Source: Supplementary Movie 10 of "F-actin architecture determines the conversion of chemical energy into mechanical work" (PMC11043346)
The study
The authors seal purified actin and skeletal muscle myosin II, with no cells, inside water-in-oil droplets coated with a lipid monolayer. They add proteins that change how actin filaments are arranged, then film the network while measuring how fast ATP is used.

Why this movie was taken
It compares different amounts of the Arp2/3 complex, which nucleates branched actin filaments. Three columns, labelled in the frames: 0 nM (left), 60 nM (middle) and 6 nM Arp2/3 (right). Top row: actin (red) and myosin (green; overlap looks yellow). Bottom row: NADH fluorescence (white) of the same droplets; NADH is used up one-for-one as ADP is recycled to ATP, so its signal dims as ATP is consumed. Actin is 6 µM and myosin 50 nM throughout. Actin polymerization and myosin activity are started by warming from ice to room temperature. Spinning-disk confocal for the proteins; printed clock 0 to 20 min, 21 frames, about 1 min apart. Scale bars 10 µm.

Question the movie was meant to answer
Does the amount of Arp2/3 change how the actin and myosin are distributed over time, and how the NADH signal changes?

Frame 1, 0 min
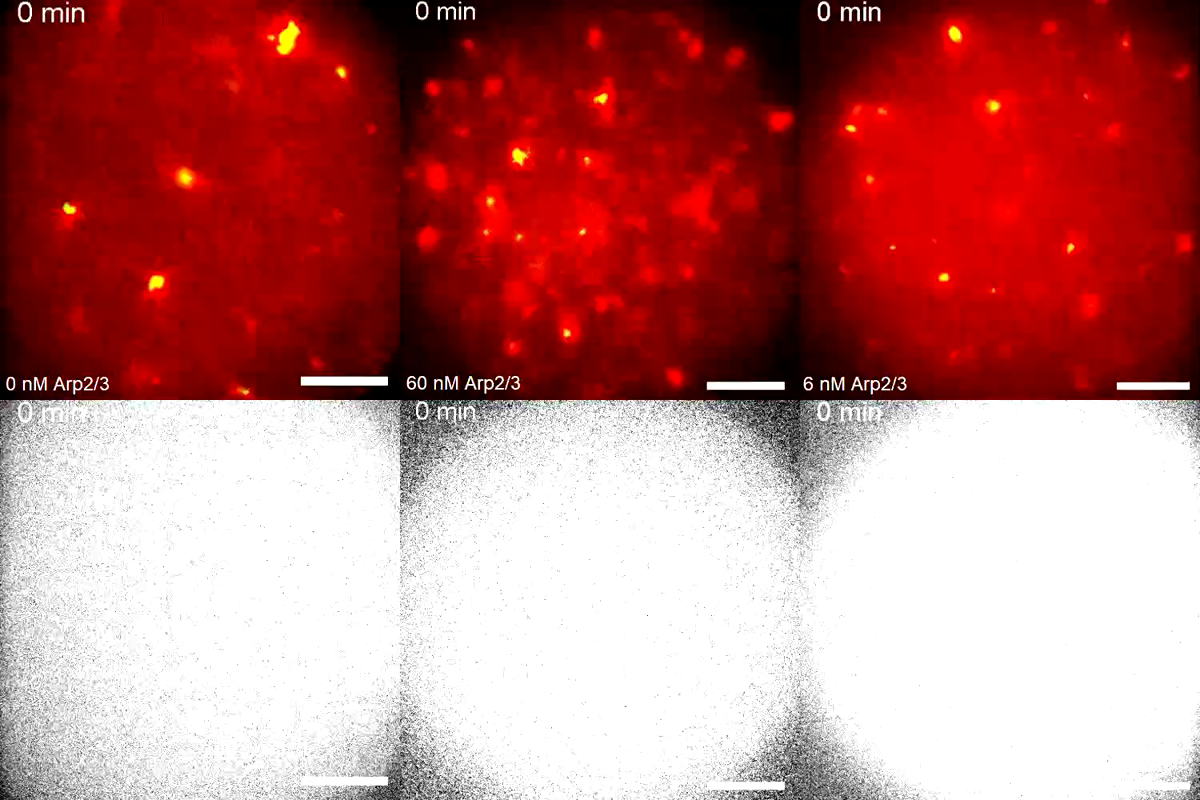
Each droplet is a cell-free contractile system. Actin monomers assemble into filaments, and skeletal muscle myosin II forms bipolar filaments whose many heads hydrolyse ATP as they pull on actin. In other work, Arp2/3 that has been switched on by an activator starts new filaments as branches on the sides of existing ones, giving dense, short-filament networks. Those differ from the longer filaments expected without it in how far myosin can slide and gather material. A recycling system turns ADP back into ATP and consumes one NADH for each ADP recycled, so the rate of NADH loss reports ATP turnover, mostly by myosin, with a smaller contribution from actin assembly. The experiment asks whether branching changes both contraction and this energy cost.

Actin organisation already differs with Arp2/3 dose. At 60 nM, actin is concentrated in dozens of foci, only some containing visible myosin, which suggests that branched nucleation itself seeds them. At 0 and 6 nM, actin is still mostly diffuse, and myosin sits in a few compact, actin-rich clusters. Because these occur without Arp2/3, myosin clustering does not need branching. Assembly has probably begun during warming, before the first image. NADH is abundant in all three droplets, but its display is saturated, so early consumption could be hidden.

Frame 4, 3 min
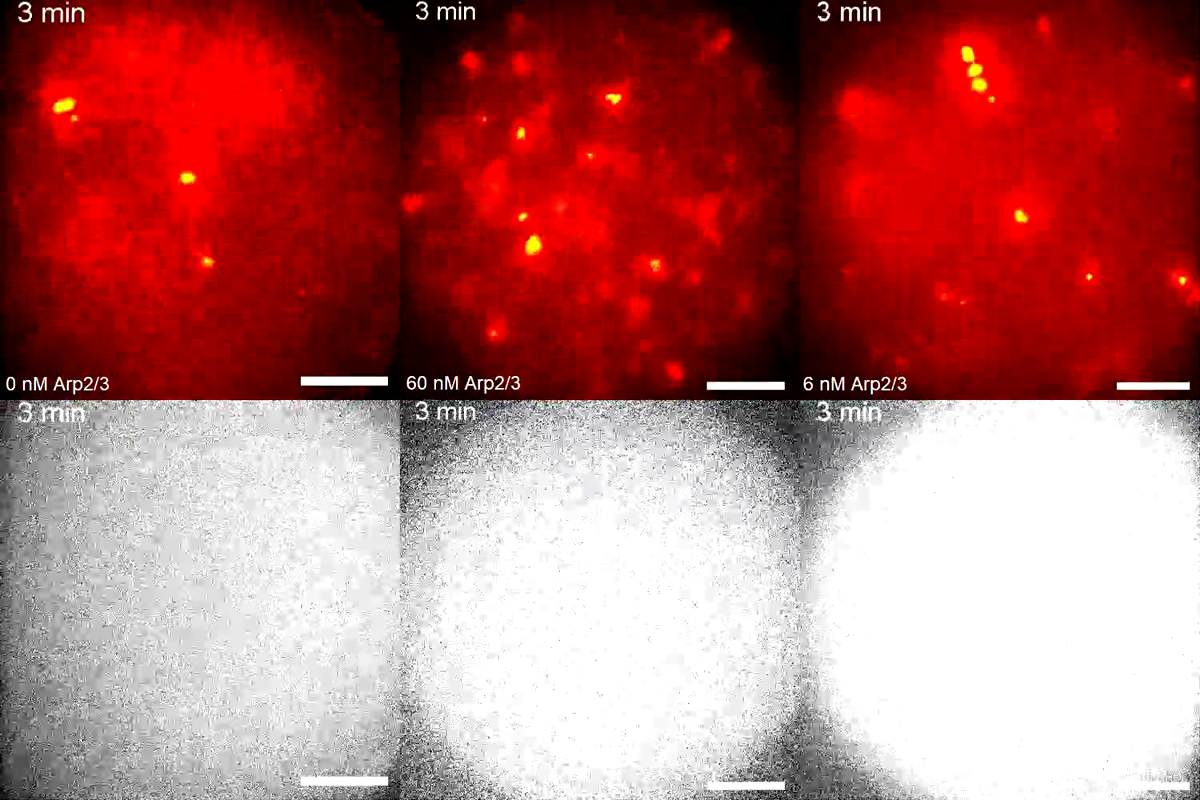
Without Arp2/3, myosin is rearranging the network quickly. Its clusters change place and number within a minute, and at 2 min they are large, sit in dense actin haloes and have faint straight actin streaks running from them. This fits myosin pulling in long filaments. By 3 min few clusters remain in view and the actin is a broad haze, brightest on the side where the large clusters had been, so they may have moved out of the confocal plane rather than come apart.

At 60 nM, the network rearranges only briefly. Within the first minute several small myosin spots disappear, and a bright cluster appears where only a faint patch lay, by gathering or by coming into focus. From 1 to 3 min the main myosin clusters and many actin foci shift by no more than about 1.5 µm, as if branching confines contraction to local patches. The 6 nM droplet looks intermediate: some clusters persist, while three now line up in a row, perhaps along a shared actin bundle.

NADH has clearly fallen at 0 nM and slightly at 60 nM, mainly near the edge, so ATP is being turned over. At 6 nM it still saturates the display. Because the droplets began at different brightness, these losses cannot yet be ranked as rates.

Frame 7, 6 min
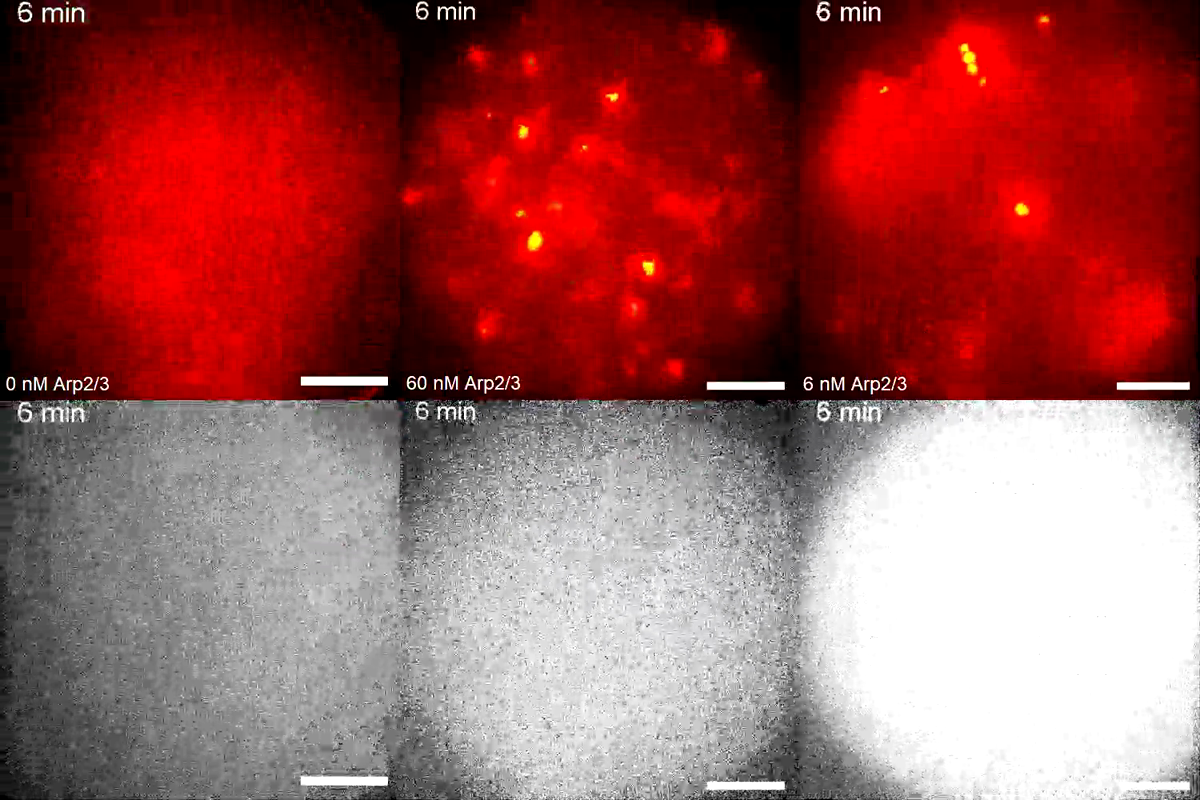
Without Arp2/3, the droplet keeps spending ATP although no myosin cluster remains in view: the last ones vanish between 3 and 4 min, and NADH keeps falling through 6 min. The actin left behind is a smooth haze, but it is moving: its brightest part shifts by about 10 µm from 3 to 6 min, away from the side where the clusters had been, and that side darkens. The whole network is probably being drawn, or is drifting, as one connected body. Continued turnover suggests that myosin is still working, most likely in clusters gathered outside this plane. Myosin too dispersed to see is possible, and NADH bleaching could add to the dimming.

At 60 nM, most actin foci hold their places and one myosin cluster brightens where it sits, strengthening the idea that branching localises contraction. NADH drops from near saturation to grey, so this almost stationary network also turns over ATP. Motor heads can cycle without large-scale movement.

At 6 nM, the row of three clusters stays put and shortens from about 5 to 3 µm, while other clusters appear or disappear and broad actin-rich patches develop, giving intermediate mobility. Its NADH retreats slightly at the droplet edge, but the centre remains saturated, hiding its rate.

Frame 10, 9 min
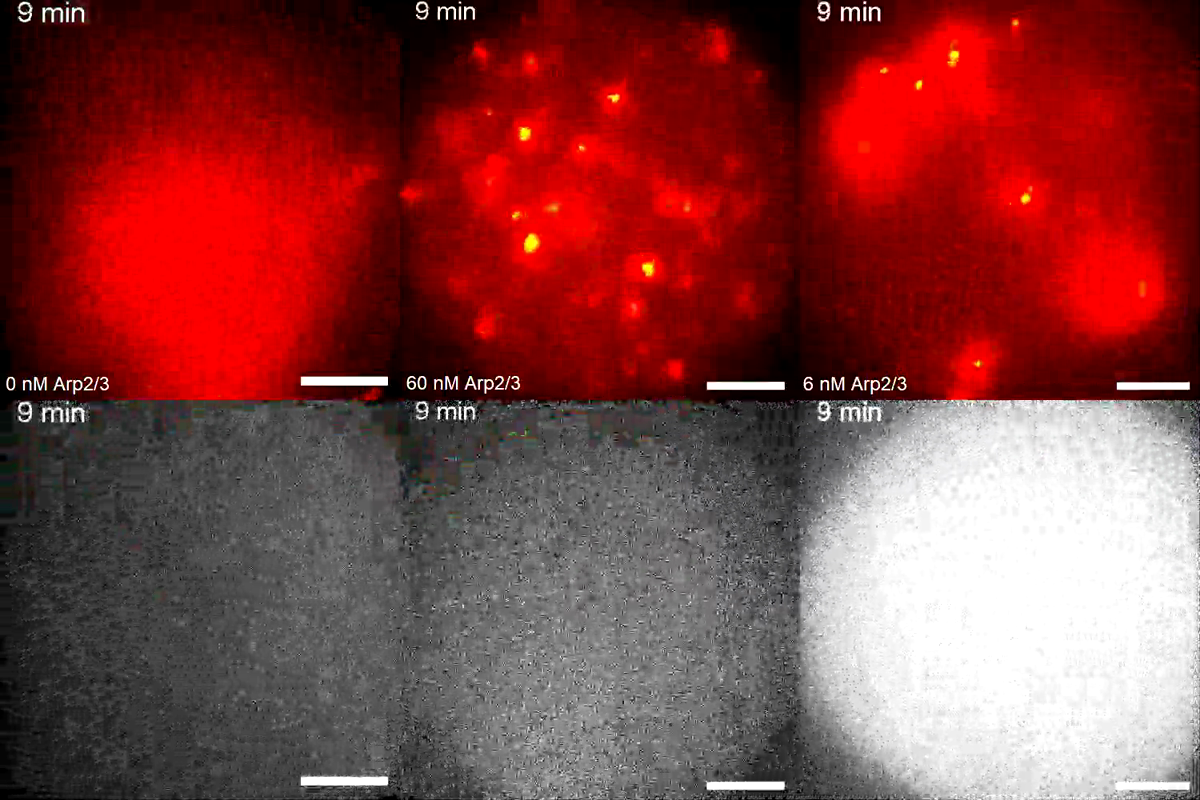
The 0 nM network is now condensing as one body. Its actin haze, already shifting since 3 min, moves about 8 µm further and gathers into a single bright mass from 6 to 9 min, while the droplet's far side goes on losing actin. The blurred mass is probably out-of-focus light from a contracted aggregate above or below the plane. A myosin spot crosses the edge of view only at 8 min. Together these favour myosin gathered out of plane over myosin dispersed.

At 6 nM, contraction is regional: actin draws into a few compact domains and thins between them. The row of three myosin clusters closes up at 7 min and reads as one by 8 min, through merging or loss from focus. At 60 nM, foci stay fixed, as expected if short branched filaments limit how far force spreads. Branched networks also hold myosin filaments back directly, by reducing their processivity, in earlier reconstitution work (PMC9669029).

NADH darkens strongly at 60 nM, so a static network is still spending ATP heavily. At 6 nM the dimming spreads inward from the edge while the centre stays saturated, revealing consumption, but not its rate.

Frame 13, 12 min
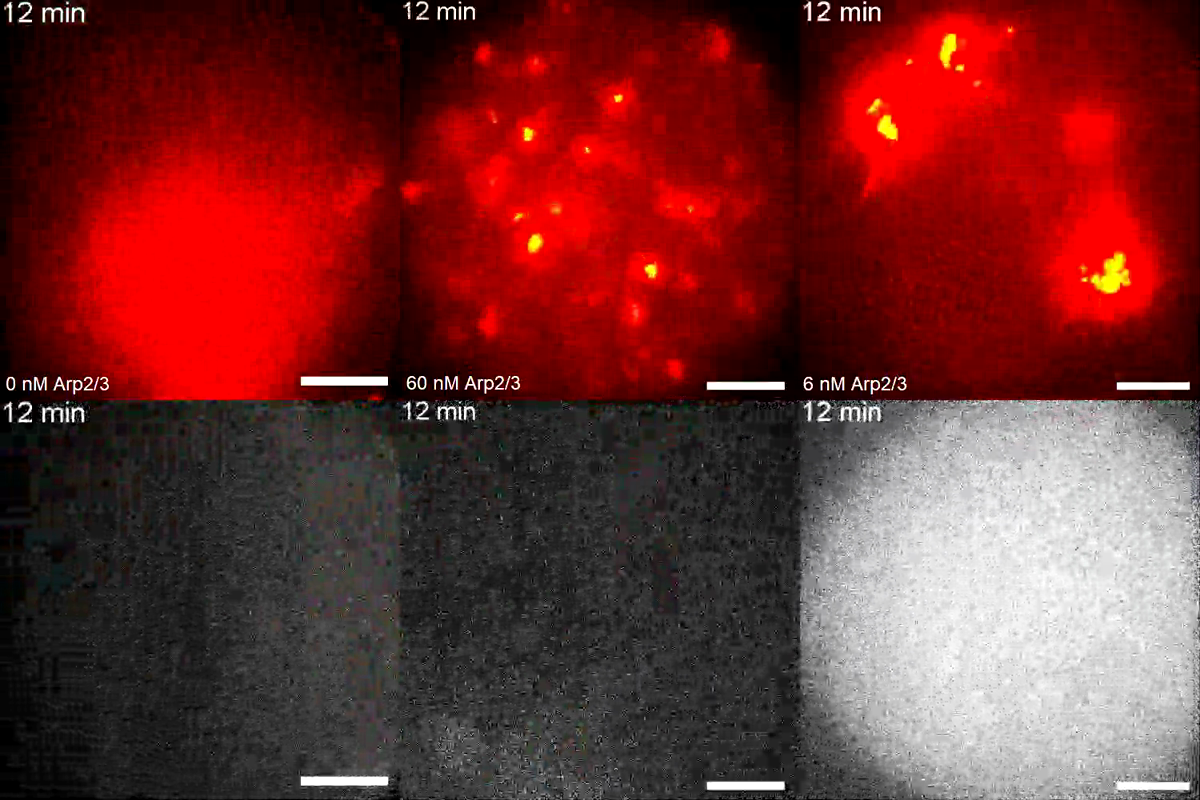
At 6 nM Arp2/3, myosin and actin are gathering into a few large contractile aggregates. The isolated central myosin cluster is gone by 10 min and the actin patch at the near edge fades by 11 min, while myosin builds up inside the two main actin domains, forming large, ragged clusters by 12 min. Probably the network is still connected enough for motors to draw smaller clusters together, although aggregates drifting into the focal plane could add to the apparent growth. The domain rims sharpen too, which fits either.

At 60 nM, the foci stay put while NADH falls to near the display floor. At 0 nM, the blurred actin mass tightens slightly and NADH is already near the floor. In the usual coupled assay, phosphoenolpyruvate regenerates ATP and NADH only reports it, so low NADH need not mean stalled motors.

At 6 nM, NADH drops below saturation even centrally by 12 min, showing droplet-wide turnover.

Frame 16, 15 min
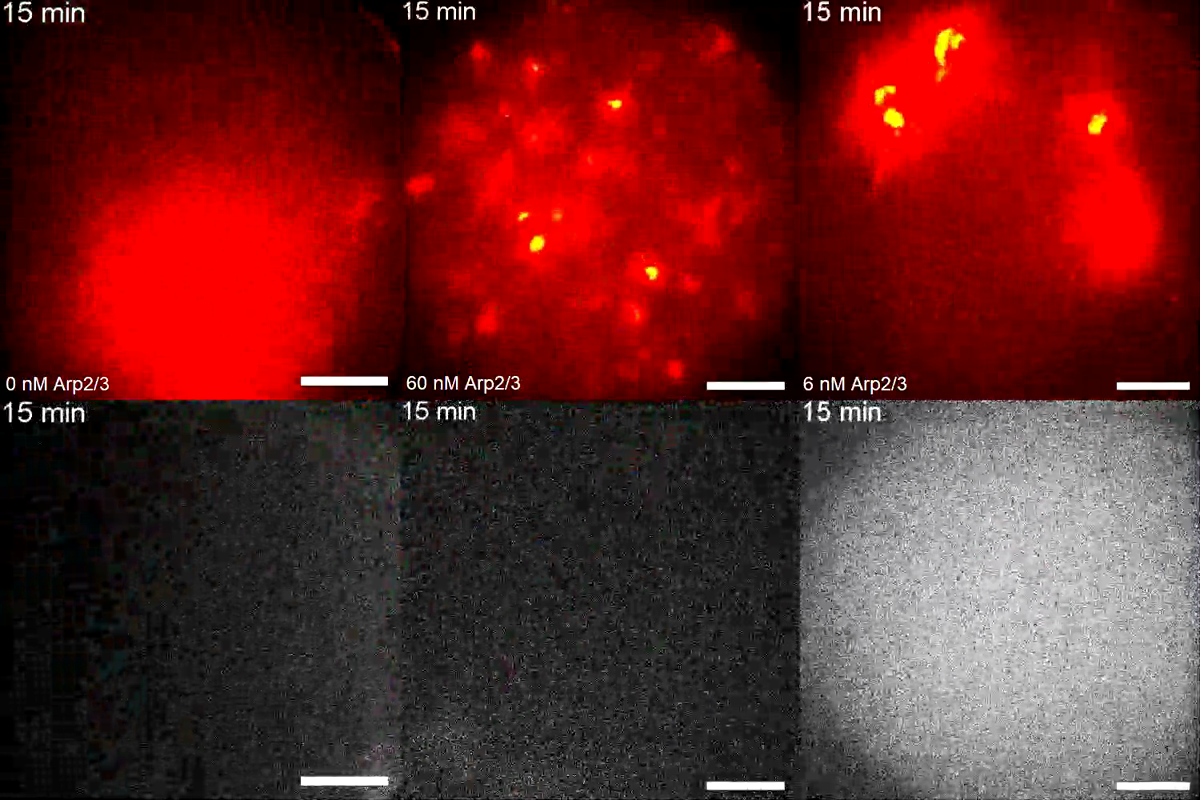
At 6 nM Arp2/3, the network is still contracting regionally. The larger actin domain on one side moves toward its smaller neighbour until the two nearly join, probably as motors shorten the actin linking them. Its large myosin cluster breaks into smaller visible pieces at 13-14 min and is gone by 15 min, while a compact cluster appears in the smaller domain at 14 min. Myosin could be travelling between them, but actin also blurs where myosin is lost, so movement through the focal plane is at least as likely. This makes drift into focus a stronger alternative for the cluster growth at 12 min. The opposite domain keeps its two clusters and its pointed actin tail.

At 60 nM, one of the main myosin clusters disappears from view at 15 min, and several neighbouring foci fade or blur with it, through local remodelling or a focus change. The other main myosin clusters barely move. The 0 nM mass is nearly unchanged.

NADH at 6 nM now falls clearly to mid-grey across the droplet, so ATP turnover continues. At 0 and 60 nM it sits near the display floor and says little about ongoing turnover.

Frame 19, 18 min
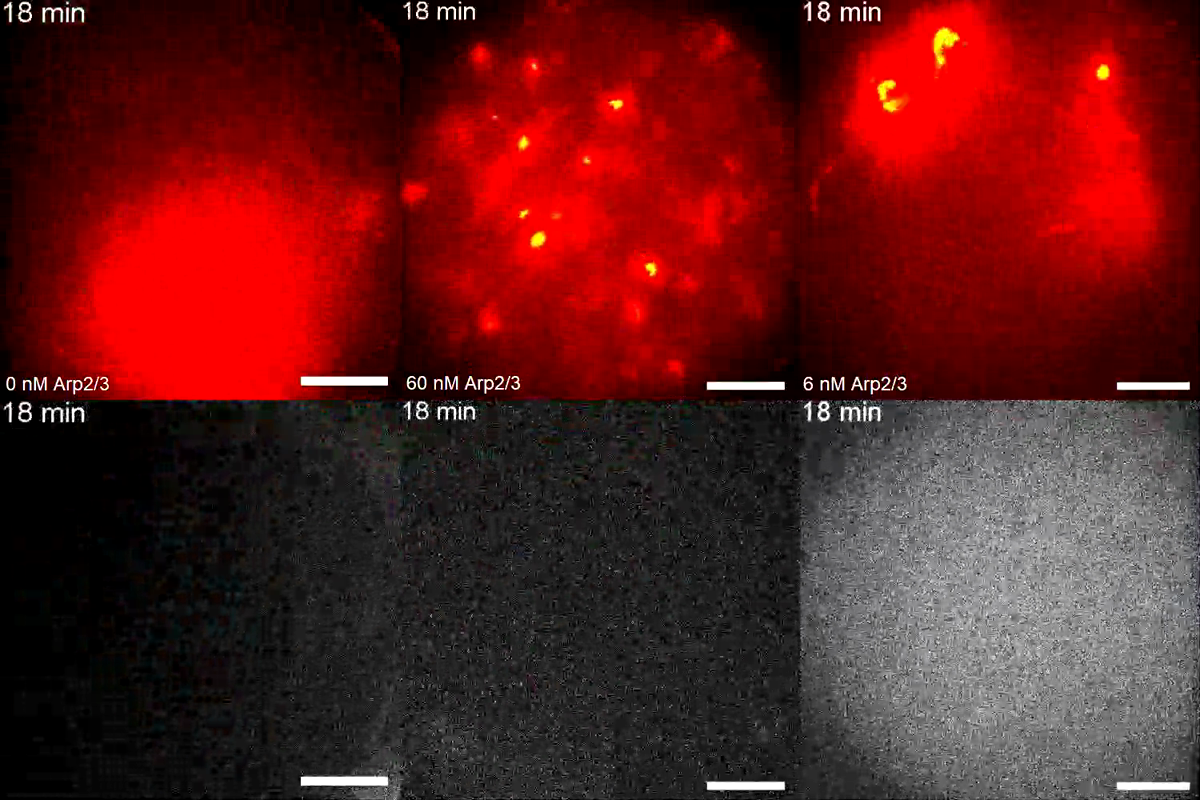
At 6 nM Arp2/3, the contractile domains are still remodelling and ATP turnover continues. The two nearly joined actin domains now form one tapering body, its once-bright end blurring. By 16 min the compact myosin cluster has shrunk where it sits, and a second spot has appeared about 8 µm further out. The outer spot then brightens while the inner one fades, and only the outer remains by 18 min. Transfer of myosin along an actin bundle would explain this, but because neither spot is seen travelling between the two sites, movement through focus explains it at least as well. The opposite domain keeps both clusters but loses its pointed actin tail between 17 and 18 min and becomes rounder, while a thin, detached actin strand comes into view beside it.

At 60 nM, the myosin cluster that vanished at 15 min is back in the same place at 16 min, and the faded actin foci sharpen again in place, so a brief focus change explains the loss better than remodelling. The 0 nM mass looks slightly denser.

NADH at 6 nM keeps falling droplet-wide despite localised myosin. NADH should diffuse across a droplet within seconds, so earlier edge-first dimming probably reflected optics, not local consumption.

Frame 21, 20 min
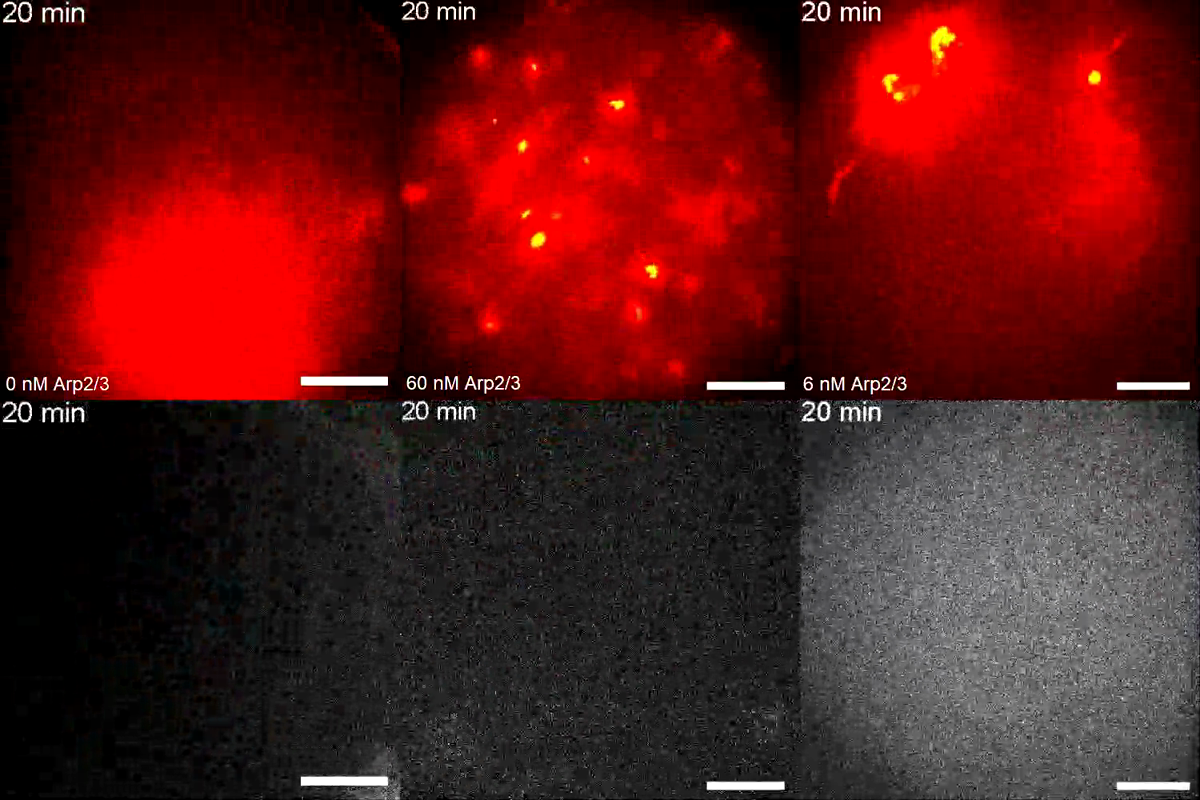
At 6 nM Arp2/3, the contractile domains are still tightening slowly. The two myosin clusters in the rounded domain move about 1-2 µm closer together, and a detached actin strand beside it shifts inward from the droplet edge. The single myosin spot in the opposite domain also edges inward, with a thin actin strand now visible on its outer side. This fits motors pulling on remaining actin bundles, although that domain's fading actin suggests some movement through focus.

The 60 nM foci and the 0 nM mass barely change. In these droplets, actin thus ends as one condensed mass without Arp2/3, a few regional aggregates at 6 nM and many stationary foci at 60 nM, probably because more branching shortens the distance over which force spreads.

NADH at 6 nM dims further but remains well above the display floor. Its unsaturated decline looks slower than the earlier one at 60 nM, but different starting levels, possible display scaling and one droplet per dose prevent a firm ranking of ATP use.

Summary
These cell-free droplets couple two processes: actin assembly, probably patterned by Arp2/3 branching, and myosin II contraction, powered by ATP whose recycling consumes NADH. At 0 min, all three droplets contain myosin clusters, but only 60 nM Arp2/3 has dozens of actin foci, most without visible myosin.

Without Arp2/3, myosin clusters move quickly and leave view by 4 min. The actin haze shifts across the droplet from 3 min, by almost 20 µm in all, and condenses into one mass by 9 min, probably around myosin outside the focal plane. At 60 nM, the pattern rearranges in the first two minutes, then the main foci barely move from 6 to 20 min apart from a brief focus change at 15 min, probably because short branched filaments limit how far force spreads or how far myosin can walk. At 6 nM, actin and myosin gather into a few regional aggregates by 12 min, which are still remodelling at 20 min.

NADH falls in all three droplets. It is near the display floor by 12 min at 0 and 60 nM, but still well above it at 6 nM at 20 min.

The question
The movie answers this partly. Actin and myosin distribution clearly differs between the droplets: one condensed mass at 0 nM, a few aggregates at 6 nM and many nearly stationary foci at 60 nM (compare 0, 6, 12 and 20 min). That fits a graded effect of branching on how far contraction reaches, although each dose is one droplet seen in one plane.

NADH declines at every dose, but its rates cannot be firmly ranked. The decline does not follow dose order: once each centre is unsaturated, 0 and 60 nM dim at similar rates, and 6 nM dims about half as fast. The 6 nM centre was largely saturated until about 11 min, hiding early consumption, and starting levels, droplet size, display scaling and bleaching could differ.

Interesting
1. The 60 nM network spends ATP heavily while barely moving (6-12 min). Motors may cycle against a network that cannot shorten far, so turnover need not track contraction. I am fairly confident that motors are the main consumers: in the study's companion movies, NADH is still bright at 20 min with 300 nM Arp2/3 but no myosin, and with blebbistatin, yet nearly gone by about 13 min with 300 nM Arp2/3 plus myosin. A myosin-free droplet at 60 nM would give the background for this dose.

2. Many 60 nM foci show actin without visible myosin at 0 min, so branching may seed foci that capture motors later. I am fairly confident about the seeding, because a companion droplet with 300 nM Arp2/3 and no myosin also forms about a hundred actin foci; later capture of motors is less certain. Imaging labelled Arp2/3 with myosin, or adding the Arp2/3 inhibitor CK-666, would test this.

3. Myosin at 6 nM forms large, ragged clusters (12-20 min), unlike the compact spots at 60 nM, and a curved actin strand lies apart from the rounded domain at 20 min. Sparse branching may let contraction merge clusters but also tear the network. I have low confidence because aggregates may drift through focus; fast three-dimensional imaging with sparsely labelled myosin would test it.

